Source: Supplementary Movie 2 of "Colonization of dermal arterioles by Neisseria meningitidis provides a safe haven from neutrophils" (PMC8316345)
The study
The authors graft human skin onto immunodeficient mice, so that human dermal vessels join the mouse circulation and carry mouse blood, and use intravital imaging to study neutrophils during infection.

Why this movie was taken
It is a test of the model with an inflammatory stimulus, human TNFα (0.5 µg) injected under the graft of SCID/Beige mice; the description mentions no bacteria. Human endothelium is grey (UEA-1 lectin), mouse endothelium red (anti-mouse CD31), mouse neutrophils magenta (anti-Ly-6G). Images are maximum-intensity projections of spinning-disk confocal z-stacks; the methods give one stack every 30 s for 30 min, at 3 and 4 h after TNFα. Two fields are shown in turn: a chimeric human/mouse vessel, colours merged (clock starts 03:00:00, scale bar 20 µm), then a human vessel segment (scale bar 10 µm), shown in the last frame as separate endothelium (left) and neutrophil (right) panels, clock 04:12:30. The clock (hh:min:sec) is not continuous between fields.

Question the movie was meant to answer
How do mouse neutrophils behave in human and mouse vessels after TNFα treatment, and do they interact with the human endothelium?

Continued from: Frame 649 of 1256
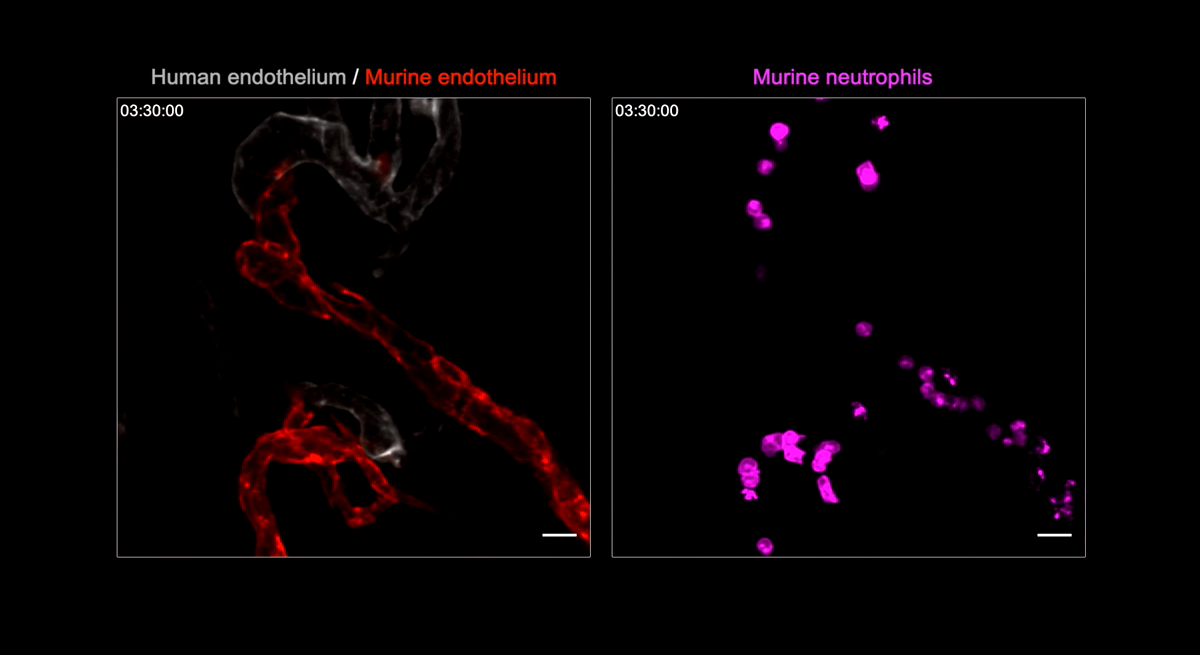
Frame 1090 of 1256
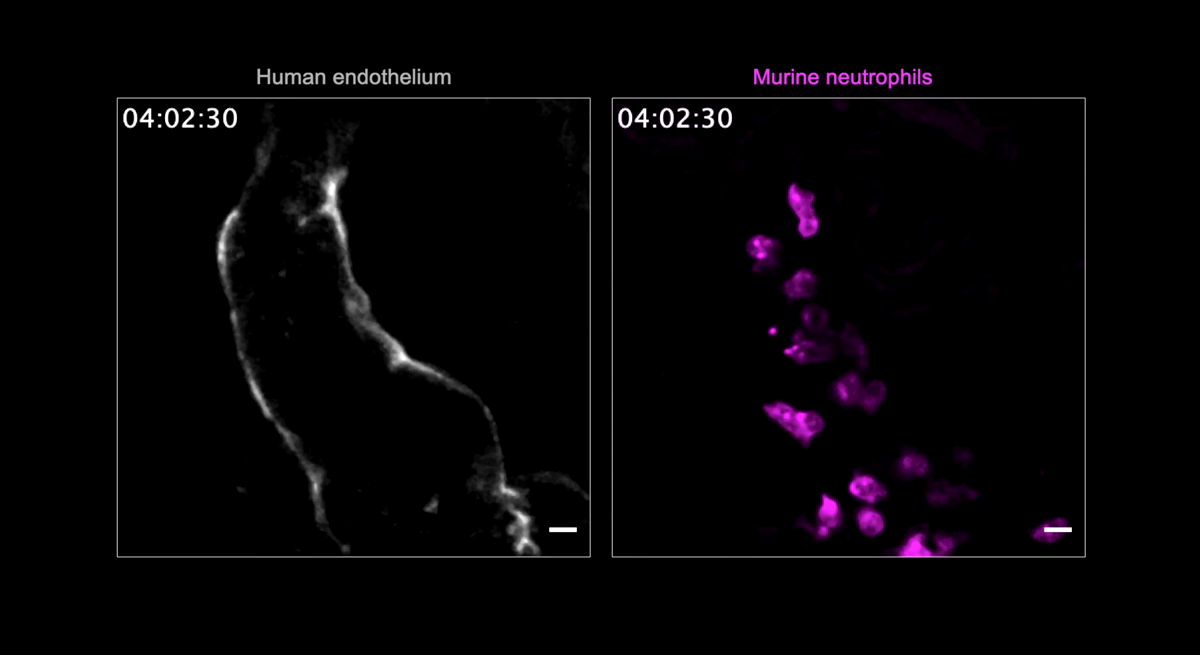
Mouse neutrophils crowd a different human vessel four hours after TNFα and crawl over it throughout the 15 min shown (04:00–04:15, then replayed from the start), so adhesion to human endothelium isn't peculiar to species junctions. Because the field has changed, more cells here than in the first human bend needn't mean that recruitment rose with time.

UEA-1 traces a channel widening from about 40 to 65 µm, compatible with a venule, where TNFα-activated walls capture most neutrophils in other tissues. Roughly 15 cells lie within it. One climbs 27 µm to an inward spur of the wall by 04:06, about 4.5 µm/min, then stays there reshaping; a neighbour creeps the same way at under 2 µm/min. On the wall of the wider part, a cell brightens from about 04:08:30, tapers, rounds and crawls at about 4 µm/min, while one on the opposite wall holds its place until about 04:07. Their speeds are below the 10 µm/min averaged in inflamed mouse venules (PMC4007766). Several head for the narrower end, which may reflect flow or chemokine; neither is shown.

Cells projected mid-channel probably sit on the near or far wall. One lies beyond the outline near a faint UEA-1 arc and leaves the field by 04:05:30, so a side branch is as plausible as exit.

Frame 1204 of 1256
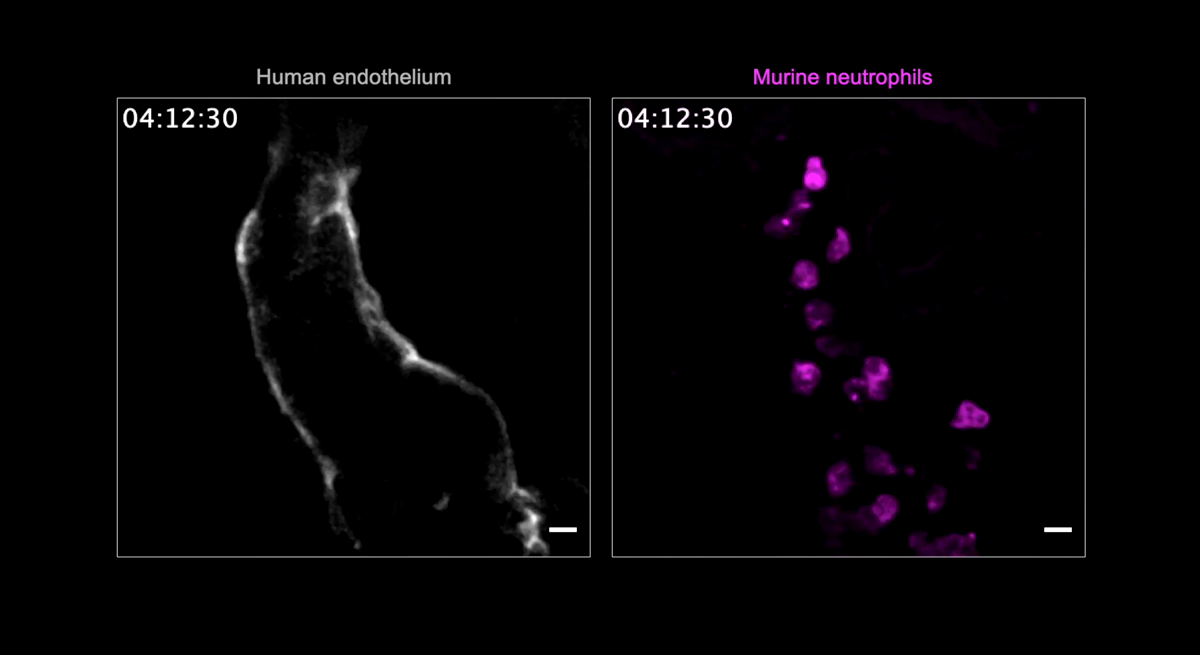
The replay of this human vessel, with Ly-6G apart from UEA-1, shows the same neutrophils crawling in bouts and reshaping while attached. The two-lobed cell beside the inward spur shortens and climbs about 14 µm along the vessel from 04:02:30 to 04:06, roughly 4 µm/min. It then holds place while reshaping. The tapered cell across from it rounds up by 04:04, elongates and rounds again, moving little until crowding makes it hard to follow. Cycles of actin protrusion and contraction over integrin anchors probably drive this.

Against the far wall, a neutrophil brightens, tapers, rounds and becomes lobed; it could be a newcomer or a cell changing depth. From 04:10 it crawls some 12 µm along the wall in 2.5 min. A bright Ly-6G speck travels nearly 40 µm toward the spur in 10 min, including about 10 µm in one 30 s step, perhaps a fragment or antibody clump carried by a dim cell.

The cell outside the outline moves farther away and out of the imaged field by 04:06, so side branch versus exit stays unresolved. The wall remains largely continuous under the neutrophils. UEA-1 haze spreads beside the spur, probably because tilted endothelium comes into focus there.

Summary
Human dermal and mouse vessels share one bloodstream, and mouse neutrophils adhere to, crawl over and pass between both walls. From other work, TNFα makes endothelium display selectins, integrin ligands and chemokines that capture these cells; none is labelled here.

At 03:00 neutrophils already occupied both vessel types. Between 03:00 and 03:12 those in the wide human bend separated, and two reached a fork, one at about 10 µm/min and one probably faster. By 03:13 a cell below the upper junction had passed from mouse to human wall, and the mouse loop then lost its bright cells. From 03:17 to 03:30 most cells crept or stayed arrested, while one in the diagonal mouse vessel travelled at 11–13 µm/min. In the lower mouse network, cells linked into a chain and then clustered. The split-channel replay showed the same period.

From 04:00 to 04:15, a different human vessel held roughly 15 neutrophils, which reshaped and crawled in bouts, at about 4–5 µm/min in the clearest tracks, along a largely continuous wall. This too was shown merged and then replayed split.

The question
Partly answered. Mouse neutrophils do interact with human endothelium: they stay for minutes, change shape, crawl mostly at about 3–10 µm/min and arrive from mouse wall (frames 196–385; replay 484–649). A second human vessel supports this (748–940; replay 1039–1231). In mouse vessels they behave similarly, with crowding, arrest and crawling, plus one faster cell. For comparison, neutrophils average about 10 µm/min in inflamed mouse venules (PMC4007766).

The movie doesn't show that TNFα causes this, because there is no untreated field. It can't compare recruitment between species fairly from so few vessels, and imaging every 30 s would miss fast rolling. Exit into tissue remains unproven, because projection hides whether cells lie inside the lumen.

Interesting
1. Neutrophils cross from mouse to human wall while crawling, and one probably drops back to the boundary, so adhesion may be continuous across the junction in both directions. Farther along the human wall, two cells stop at the same fork while a third turns up another branch, so shared guidance by shear or chemokine is only possible. I'm fairly confident of the crossing, less of guidance. Test with flow tracers, and with blocking antibodies against mouse LFA-1 or Mac-1 and human ICAM-1.

2. In the diagonal mouse vessel, one cell crawls past arrested neighbours. This could reflect differences in cell activation, local ligands or position inside versus outside the lumen. The speed difference is clear; its cause isn't. Test with luminal dextran, depth-resolved tracking and an activation marker such as CD11b.

3. CD31-positive specks gather into a patch in the human vessel beside the neutrophil mass at the fork between 03:08:30 and 03:10, and the patch persists to 03:30. Platelets or other blood cells collecting there fit best; mouse endothelium coming into focus is possible, and bleed-through is unlikely because nearby neutrophils show no such signal. The patch is clear, its identity is not. Test with a platelet label, single-stain controls and optical sections.

